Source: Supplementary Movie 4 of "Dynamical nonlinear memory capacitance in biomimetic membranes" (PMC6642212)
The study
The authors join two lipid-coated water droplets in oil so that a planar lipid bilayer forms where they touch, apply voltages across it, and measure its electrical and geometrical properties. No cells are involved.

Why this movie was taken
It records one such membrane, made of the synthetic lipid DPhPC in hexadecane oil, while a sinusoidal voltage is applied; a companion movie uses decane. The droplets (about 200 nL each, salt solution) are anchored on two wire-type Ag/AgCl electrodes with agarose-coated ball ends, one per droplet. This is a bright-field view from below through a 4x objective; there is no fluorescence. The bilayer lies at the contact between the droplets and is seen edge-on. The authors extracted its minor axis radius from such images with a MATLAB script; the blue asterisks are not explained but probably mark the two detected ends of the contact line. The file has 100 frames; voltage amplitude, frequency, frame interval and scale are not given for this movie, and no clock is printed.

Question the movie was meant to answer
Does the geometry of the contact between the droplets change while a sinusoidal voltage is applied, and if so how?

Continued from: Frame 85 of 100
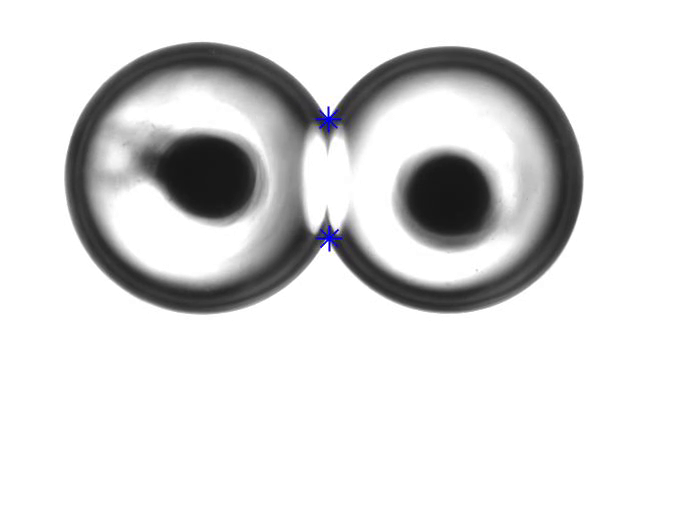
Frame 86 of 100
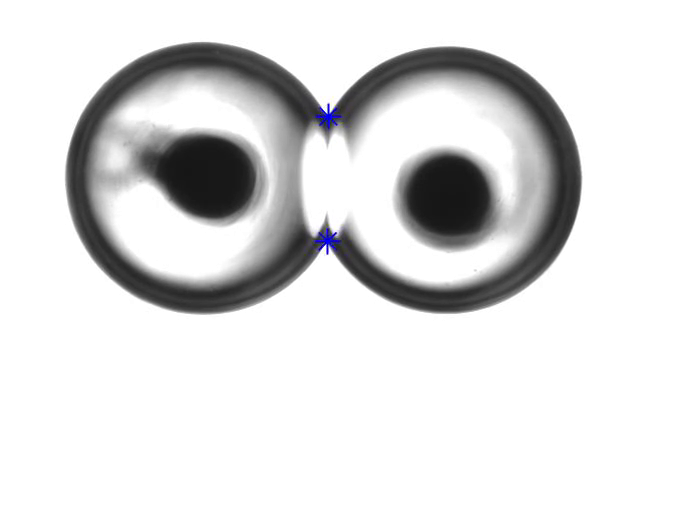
The membrane is close to the peak of its widening, where frame 84 had left it. The contact in frame 86 is within about 1% of frame 84, the droplets' far edges are in the same place, and the dark cusps are only very slightly closer together. Bilayer tension is therefore probably still low, and the rim may just be starting to turn toward unzipping.

The 5% difference from frame 85 is not regrowth. Monolayers peeling apart and rezipping in two steps would be far faster than in any gradual cycle, whereas frames 84 and 86 follow each other smoothly.

The pattern is now consistent. With 150 images ordered by name, frames 1, 63, 74 and 85 are images 1–4, frame 2 is image 10 and frame 35 is image 13. All the abrupt dips then disappear into a steady early widening or an ordinary retreat. The same order makes frames 58 and 59 images 150 and 16, so they are far apart in time.

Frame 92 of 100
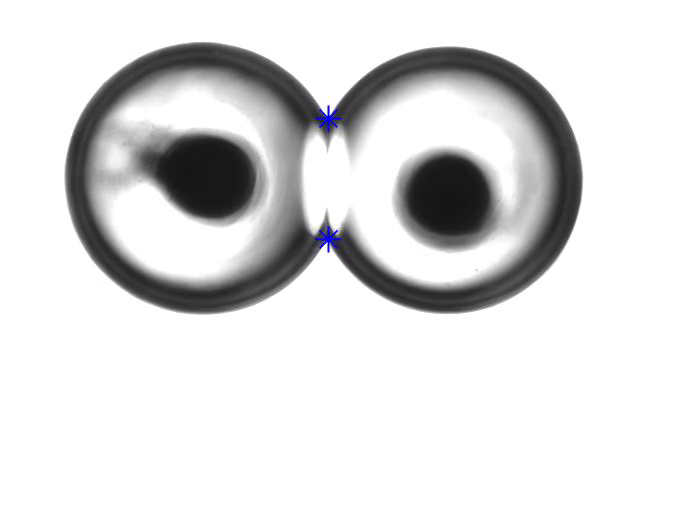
The membrane has passed its peak and is unzipping again at the gradual pace of the other cycles. Its rim hardly moves through frame 87, then retreats in small steps, leaving the contact 3–4% shorter by frame 92, or roughly 7% less area if its shape is unchanged. Both ends and the dark cusps move inward, and the droplets' far edges shift very slightly outward while the electrodes stay put.

The voltage magnitude has probably fallen from its peak, so bilayer tension is recovering and the edge is separating into two monolayers as oil re-enters. The peak, at frames 84–86, comes about 16 frames after the last, or about 15 images once frames 74 and 85 are left out, and at nearly the same width. The rhythm therefore continues across those two images, as expected if they are only out of sequence.

By this spacing a minimum is due around frames 92–94. The rim slows in the last two frames, but these are too few to show that it has stopped.

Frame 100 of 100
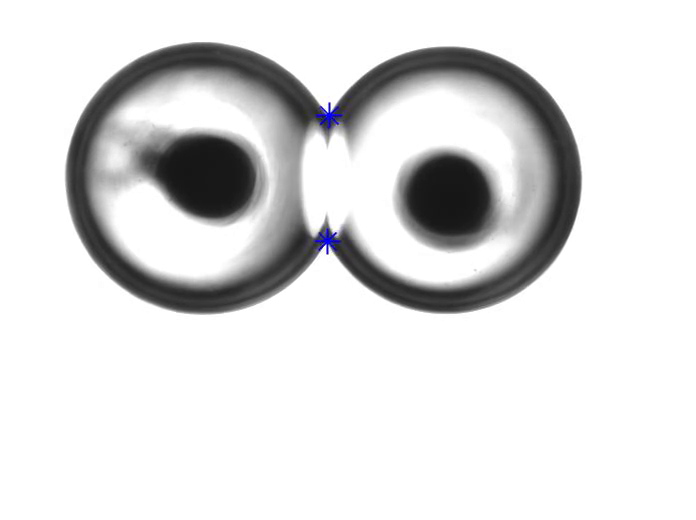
The membrane turns at the bottom of its cycle and widens again, with its edge zipping the monolayers back together. The rim rests through frames 92–94, then both ends advance, making the contact about 4–5% longer by frame 100, or roughly 9% in area if its shape is unchanged. The dark cusps separate and the far edges draw in very slightly, while the electrodes stay put. Voltage magnitude is probably rising, lowering bilayer tension and driving oil into the annulus.

Frame 96 alone is about 2% narrower. It fits as image 5, the next step after frames 1, 63, 74 and 85: across those five images the contact lengthens by about 2.5% and the cusps move steadily apart, so the membrane's first widening is recorded after all.

In this order frames 59–100 come mostly before frames 3–58. The membrane then starts narrow and widens in its first cycle. It goes on cycling about every 15 images around a mean that creeps up by about 1% more, without fusion. Electrowetting is the likeliest cause of the cycling, but the movie ends before this swing turns, and bilayer thickness and lag behind the voltage remain unmeasured.

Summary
Two DPhPC-coated water droplets in hexadecane share a bilayer whose rim can zip into, or peel back from, two monolayers. The bilayer acts as a capacitor. Charging probably lowers its effective tension, letting the monolayers outside pull the rim outward while oil leaves; discharge reverses this.

The file is not in time order. Treating it as the first 100 of 150 images ordered by name removes every abrupt dip: frames 1, 63, 74, 85 and 96 become images 1–5, frame 2 image 10, and frames 13, 24, 35, 46 and 57 images 11–15. Frames 59–100 then mostly precede frames 3–58, and images 6–9 and 54–99 are not shown.

In that order the contact starts at its narrowest and widens by about 6% by image 10. It then cycles about every 15 images, with maxima near images 10, 25, 39, 115, 130 and 145 (frames 2, 69, 84, 19, 36 and 52) and minima near 16, 32, 47, 107, 122 and 138 (frames 59, 77, 93, 10, 27 and 44). Each swing is about 5% in length after the first. The mean width per cycle rises by about 1% more, mostly before image 100, then levels off. The droplets do not fuse.

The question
Yes, the contact changes: it repeatedly lengthens and shortens, by roughly 9–10% in area if its shape is constant. Frames 14–23, 47–56, 64–73, 75–84 and 86–95 show this best, because each is an unbroken run in which contact ends, dark cusps and the droplets' far edges move together. The movie answers clearly that the geometry changes and that the change is largely reversible and periodic. It answers only partly how voltage controls it. Electrowetting fits best: in the companion movie of a hexadecane bilayer forming at zero voltage, the droplets draw together and level off, without cycling. Without the voltage trace or frame timing, the frequency relation, lag and amplitude dependence remain open. Membrane thickness cannot be seen.

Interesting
First, the membrane keeps part of its first widening. Its later minima stay about 3% longer than frame 1, and the first maxima are slightly lower than the late ones. Oil viscosity is known to slow how such membranes respond (PMC8145864), so slow rim motion may leave each cycle a remnant of the last, a short-lived memory of past voltage. Unfinished spontaneous adhesion could add to it. I am moderately sure of the rise and less sure of its cause. Varying frequency, and switching the voltage off to watch the rim relax, would test this.

Second, each swing probably reflects a small tension change. Treating the droplets as spherical caps, the contact angle rises from about 26.6° to 28°, implying roughly 1% lower bilayer tension but about 10% more adhesion energy. Confidence is low to moderate, because small width errors matter. Simultaneous capacitance and monolayer-tension measurements would test it.

Third, widening of equal size may occur for both voltage polarities, giving two swings per voltage period, or about 30 images. The three late maxima agree to within about 1%, so alternate peaks show no clear difference, as symmetric leaflets would predict. This is a guess; a synchronised voltage trace, then a membrane with different lipids in each droplet, would test it.

